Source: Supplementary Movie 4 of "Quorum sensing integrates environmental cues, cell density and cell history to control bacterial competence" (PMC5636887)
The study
Pneumococci can enter competence, a transient state in which they take up DNA, in response to a secreted peptide, CSP. The authors use batch cultures, single-cell microscopy and a mathematical model to ask what controls entry into this state.

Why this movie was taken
It is a control, and a replicate of Supplementary Movie 3, for experiments in which two strains share a slide. Here the encapsulated D39 comC-deletion strain ADP247, which cannot make CSP, is inoculated without the wild type. One panel overlays phase contrast (grey), RFP (red) and GFP (green). Red is constitutively expressed cytoplasmic mKate2, which marks the strain. Green is SsbB-GFP, a fusion to a late competence gene that reports competence. Cells grow on a semi-solid polyacrylamide slide with C+Y medium, which the methods give as pH 7.9, after pre-culture at pH 6.8. Printed clock 0 to 170 min over 18 frames, so about 10 min per frame. Scale bar 5 µm.

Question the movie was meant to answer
Does the competence reporter signal change in this strain as it grows alone, and if so, when and where?

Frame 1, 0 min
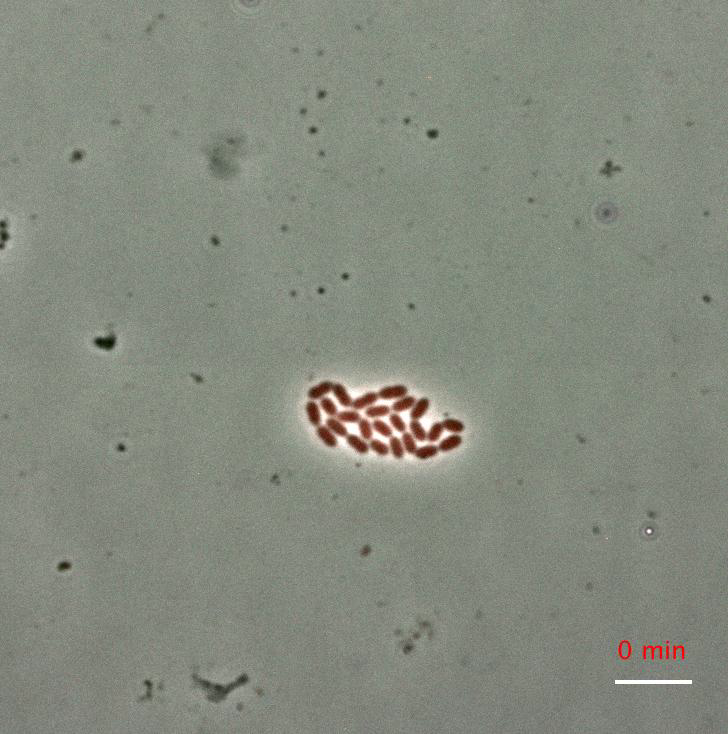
This microcolony of encapsulated pneumococci carries a competence circuit with its input removed. In wild-type cells, known work shows that ComC is processed and exported by ComAB as CSP. CSP activates the receptor kinase ComD, which phosphorylates ComE. ComE drives more comAB and comCDE expression, a positive feedback, along with the sigma factor ComX, which switches on late genes such as ssbB. SsbB coats and protects incoming single-stranded DNA, so SsbB-GFP reports cells that have run the whole cascade. Without comC, these cells make no CSP but can still sense it: in other work this same strain switched on SsbB-GFP when it grew beside wild-type colonies (PMC6289044). The move from pH 6.8 to medium at pH 7.9 favours competence in CSP producers, so growing this strain alone tests whether the reporter can come on without any CSP source.

At the start, about 25 ovoid cells lie in a single layer, all carrying constitutive mKate2. Signal in the GFP channel is only marginally higher in the cells than in the bare medium, and no cell stands out, so the cascade appears off. Several cells are elongated or lie end to end, consistent with active division. The compact cluster is probably a few founders' descendants, and narrow gaps between neighbours may reflect capsule. CSP producers would carry no mKate2 and would look dark before becoming competent; no second colony of either kind is visible in this field.

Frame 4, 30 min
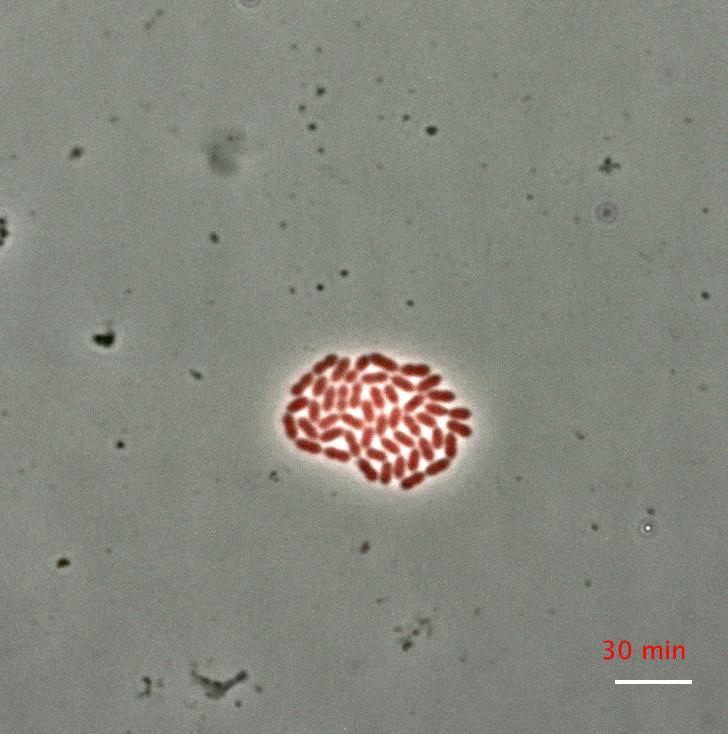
The colony is growing and dividing quickly while its competence cascade stays silent. Cell number roughly doubles in 30 min, from about 25 to about 50, so the cells are well fed and already in exponential growth. Division looks partly synchronous: by 10 min most cells have lengthened and many are constricted at mid-cell, by 20 min they are shorter and more numerous, and by 30 min many are lengthening again. This probably reflects descent from a few recent founders. Pneumococci insert new wall at mid-cell, and the resulting push between neighbours has spread the single layer and filled the deep notches of the 0 min edge.

All cells keep mKate2. With the phase contribution removed, its signal is about a quarter stronger in interior cells than at the rim, and rim cells have themselves gained about a quarter since 0 min. Out-of-focus light from more neighbours probably explains part of both; accumulating mKate2 could add to it. No SsbB-GFP is distinguishable in any cell, central or peripheral. In other work, added CSP gives a burst of late-gene expression between about 10 and 30 min (PMC3661451), so these cells are probably not receiving an effective CSP signal, and growth at pH 7.9 has not substituted for it so far.

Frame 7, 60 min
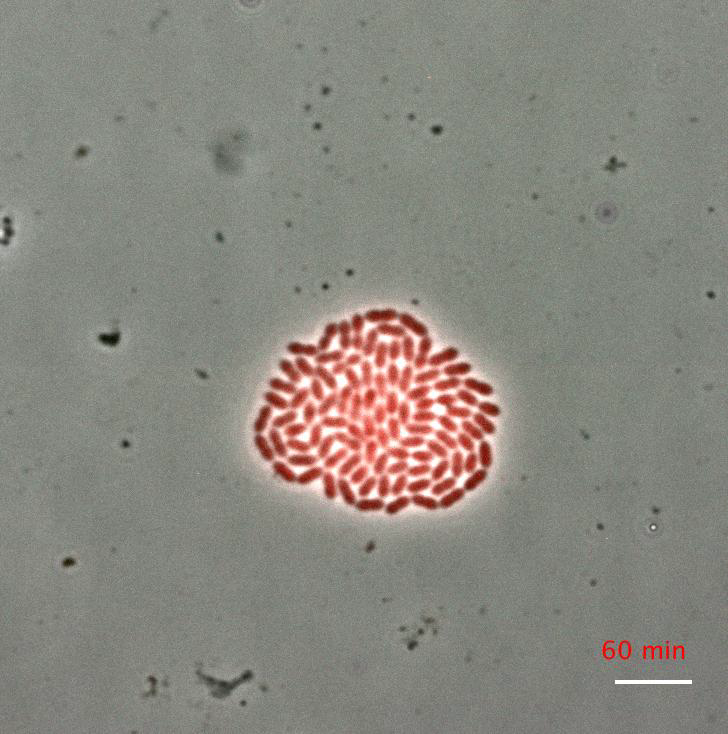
The colony has completed a second doubling without switching on competence. Cell number rises to roughly 110–120, so the generation time is still close to 30 min and crowding has not visibly slowed growth. The division rhythm repeats: many cells are constricted at mid-cell by 40 min, shorter and separated by 50 min, and lengthening again by 60 min, which supports the partial synchrony inferred earlier.

A gap that opens just inside the rim at 40 min is filled by growing neighbours by 50 min, and the single layer still spreads outward. In the centre, cells now look blurred and a few partly overlap, and their mKate2 signal, with phase removed, is about one and a half times that at the rim, a steeper contrast than at 30 min. Interior cells, hemmed in on all sides, are probably tilting or starting to stack, adding fluorescence along the light path, so this need not mean higher expression per cell.

No SsbB-GFP is distinguishable at the centre or rim. Higher density and closer contact have therefore not brought the reporter on so far, as expected if neighbours have no CSP to share.

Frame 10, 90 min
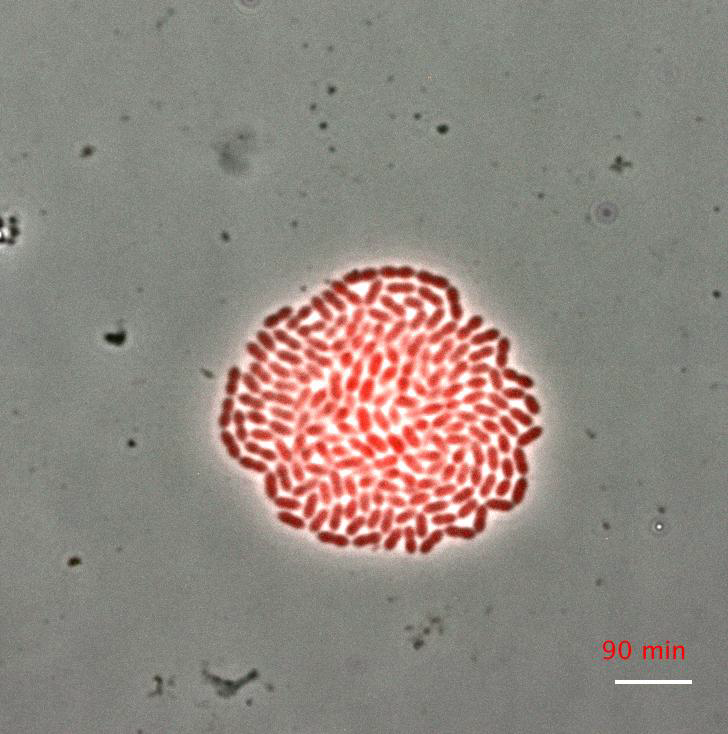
The colony is now starting to grow upward as well as outward, while its competence cascade still shows no sign of activation. Its footprint enlarges about 1.8-fold, slightly less than a full doubling, but by 80 min the centre holds distinct cells with strong mKate2 over blurred neighbours, and by 90 min there are more of them. This supports the stacking suggested earlier: wall growth probably compresses interior cells until some are squeezed out of the plane, where overlapping cytoplasms add mKate2 signal. Counting these cells, total number has probably come close to doubling again, so any slowing is small.

Many cells constrict at 70 min and are shorter by 80 min, but some rim cells are already long then, so division synchrony is probably loosening.

No SsbB-GFP is distinguishable in the stacked centre or at the rim. Continued growth and persistent mKate2 argue against general metabolic failure as the reason; missing CSP input remains the simplest explanation.

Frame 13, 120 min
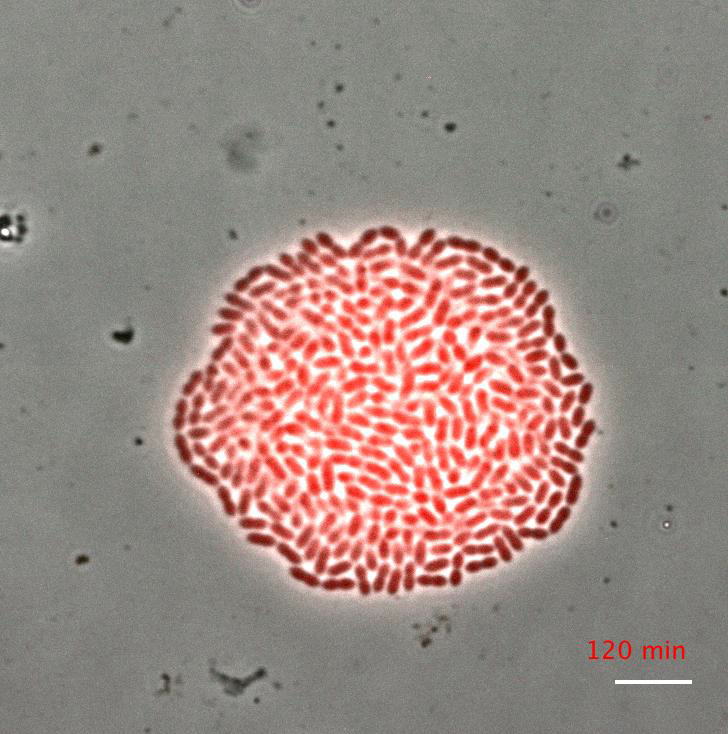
The colony is becoming a broad two-layered (possibly thicker) mound, and competence still appears off. The upper layer, a central patch over roughly a fifth of the footprint at 90 min, covers about two fifths by 110 min and about half by 120 min. It then reaches to within a few cells of the rim on most sides, leaving a wider single-layered margin on one flank. This outpaces the roughly 1.7-fold growth of the footprint, so upper cells are probably dividing while others are squeezed up from below. Adding the two layers, total growth is close to another doubling, so stacking accounts for most of the slower spreading.

At the rim, many long cells of 90 min are constricted or shorter by 100 min and lengthening by 110 min, so some synchrony persists there. Their growth also fills edge notches.

No SsbB-GFP is distinguishable in any layer: the GFP signal in stacked cells stays as low as in rim cells, although very weak expression would be missed. Stacking should help retain a secreted signal, and this strain is known to respond when wild-type neighbours supply CSP (PMC6289044), so continued silence fits the absence of CSP.

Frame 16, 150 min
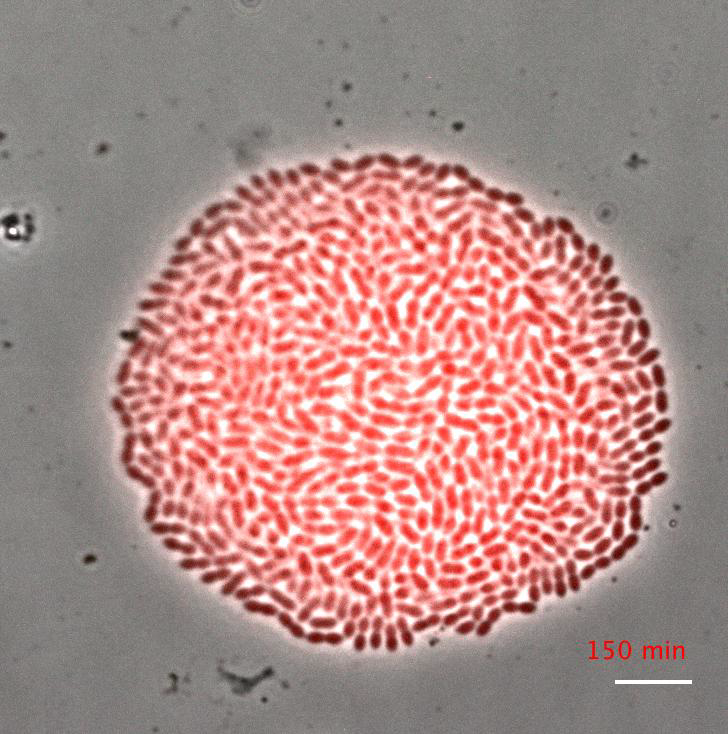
The colony keeps growing close to exponentially in its mound form, with no sign that competence has started. Its footprint enlarges about 1.8-fold, by roughly a fifth every 10 min, and the upper layer widens from about half to nearly two thirds of it. Together these amount to almost another doubling, so nutrients and accumulated acid have not clearly slowed growth. The upper layer advances with the edge, leaving a band of mostly single-layered cells. Spreading and stacking may be roughly balanced there: cells near the edge can push their neighbours outward, while those deeper in are more easily forced upward.

Growth has filled the notches of 120 min, rounding most of the outline. On one flank, many long, constricted rim cells at 140 min give way to shorter cells by 150 min, showing active division. Interior cells lie in small aligned patches, probably from division along the long axis and crowding.

The mKate2 signal of rim cells falls by about a fifth over this interval while their phase darkness stays the same. Growth may be diluting mKate2 faster than it is replaced, through repeated-exposure bleaching, slower maturation as oxygen is used, or lower expression; the movie cannot separate these.

No SsbB-GFP is distinguishable, and no isolated positive cell or local patch appears. Rare spontaneous activation is therefore not evident either, within the overlay's sensitivity, consistent with a circuit lacking CSP.

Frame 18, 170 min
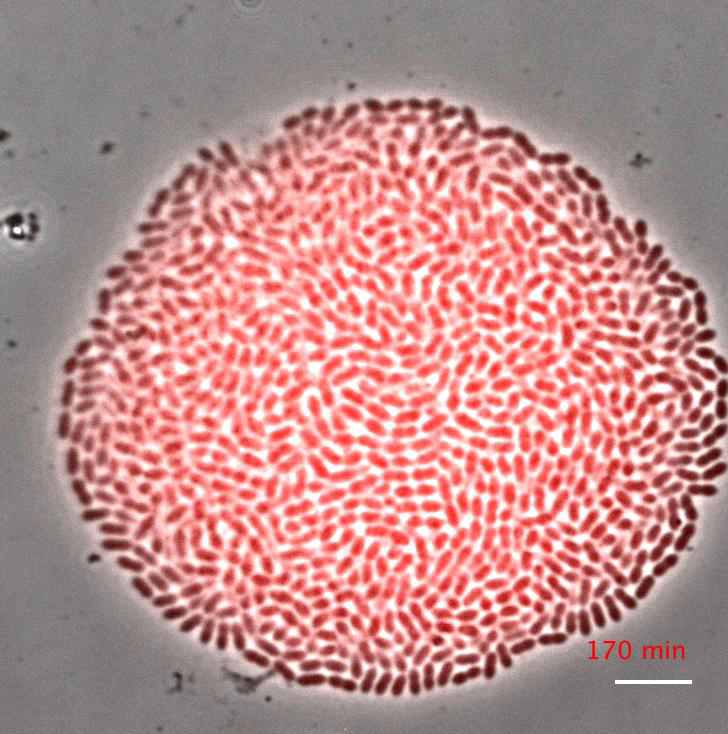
The colony ends the movie still growing, and its competence cascade shows no sign of having started. Its footprint again enlarges by about a fifth in each 10 min step, reaching the edge of the field, with the upper layer now over about 70% of it. Growth summed over the two layers corresponds to a doubling time of roughly 35 min, against just under 30 min in the first hour, so nutrient loss or acid may be slowing growth slightly, unless cells have also piled into a further layer. The mound keeps its thin, mostly single-layered margin. Many interior cells are short at 160 min and longer, often constricted, by 170 min, so some division synchrony probably persists there too.

The rim becomes less even. One indentation, with blurred cells, opens where the colony meets a smudge that lay just outside it at 150 min; an obstacle or uneven slide probably holds those cells back or tilts them. Rim mKate2 continues to dim, by roughly another tenth, but every cell still carries the marker.

No SsbB-GFP is distinguishable at the centre or rim. Across roughly five to six generations, growth, crowding and medium set at pH 7.9 have not visibly activated the reporter without *comC*. Because the same strain does switch on SsbB-GFP beside wild-type colonies (PMC6289044), a missing CSP supply is the best explanation rather than an inability to respond.

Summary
In pneumococci, ComC is known to be exported as CSP, which acts through ComD and ComE to amplify its own production and, through ComX, switch on late genes including *ssbB*. ADP247 lacks *comC*, so this loop has no source of signal, although the cells can still respond to CSP from wild-type neighbours (PMC6289044).

The colony grew while the reporter stayed dark. About 25 cells in a single layer at 0 min became about 50 by 30 min and 110–120 by 60 min, a generation time just under 30 min. Interior cells began to blur and probably tilt or stack around 60 min, and a distinct upper layer was present by 80–90 min. That layer covered about half of the footprint by 120 min and about 70% by 170 min, leaving a margin a few cells wide. The footprint grew by roughly a quarter per 10 min at first and by about a fifth per 10 min from about 80 min, reaching the edge of the field at 170 min. All cells kept mKate2, but rim cells dimmed by about a third between about 90 and 170 min. No SsbB-GFP was distinguishable.

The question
No change in the competence reporter is visible at any time or place from 0 to 170 min, at centre or rim. The GFP signal in cell bodies stays marginally above the medium, and it does not rise in stacked cells. In the companion movie of this same strain beside wild type, the reporter comes on in some cells by 50 min, with typical GFP signal in the colony rising about fivefold or more by 60 min and bright foci in several cells. Nothing comparable appears here, and the replicate control is equally silent. The movie therefore answers clearly that there is no widespread activation, nor any isolated cell at the level of clear responders, if the two overlays are displayed alike. Very weak activation, a few times below that level, cannot be excluded. Together with the companion movie, the silence is best explained by missing CSP rather than by an inability to respond; this movie alone does not test that.

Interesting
Division looks partly synchronous: many cells constrict near 10, 40 and 70 min and are shorter about 10 min later, with weaker, local signs afterwards. This could be inherited timing from a few founders, or a response to transfer onto the slide. Moderately sure; lineage tracking with labelled FtsZ, from single founders, would separate these.

The upper layer starts centrally and then follows the edge, leaving a margin only a few cells wide. Stacking may begin where growth pressure exceeds what adhesion and friction can hold flat; in *E. coli* under agarose, mechanical forces and gel concentration affect the colony size at which a similar transition occurs (PMC4208374). Sure of the pattern, less of the cause; vary gel stiffness, and compare capsule mutants by confocal imaging.

Spreading slows as stacking begins, yet the two layers together keep doubling about every 30 min until late, then perhaps every 35 min. Nutrients probably still reach the interior, and acid may build up only enough for slight slowing. Fairly sure of the expansion, unsure of interior growth; pulse-label new wall with fluorescent D-amino acids, and map pH with a sensor.

Rim mKate2 falls late although the marker is meant to be constitutive, and an isolated colony in the replicate control dims too. Bleaching, oxygen-limited maturation or lower expression could each do this. Sure of the dimming, unsure of the cause; compare colonies imaged often and only at the end.

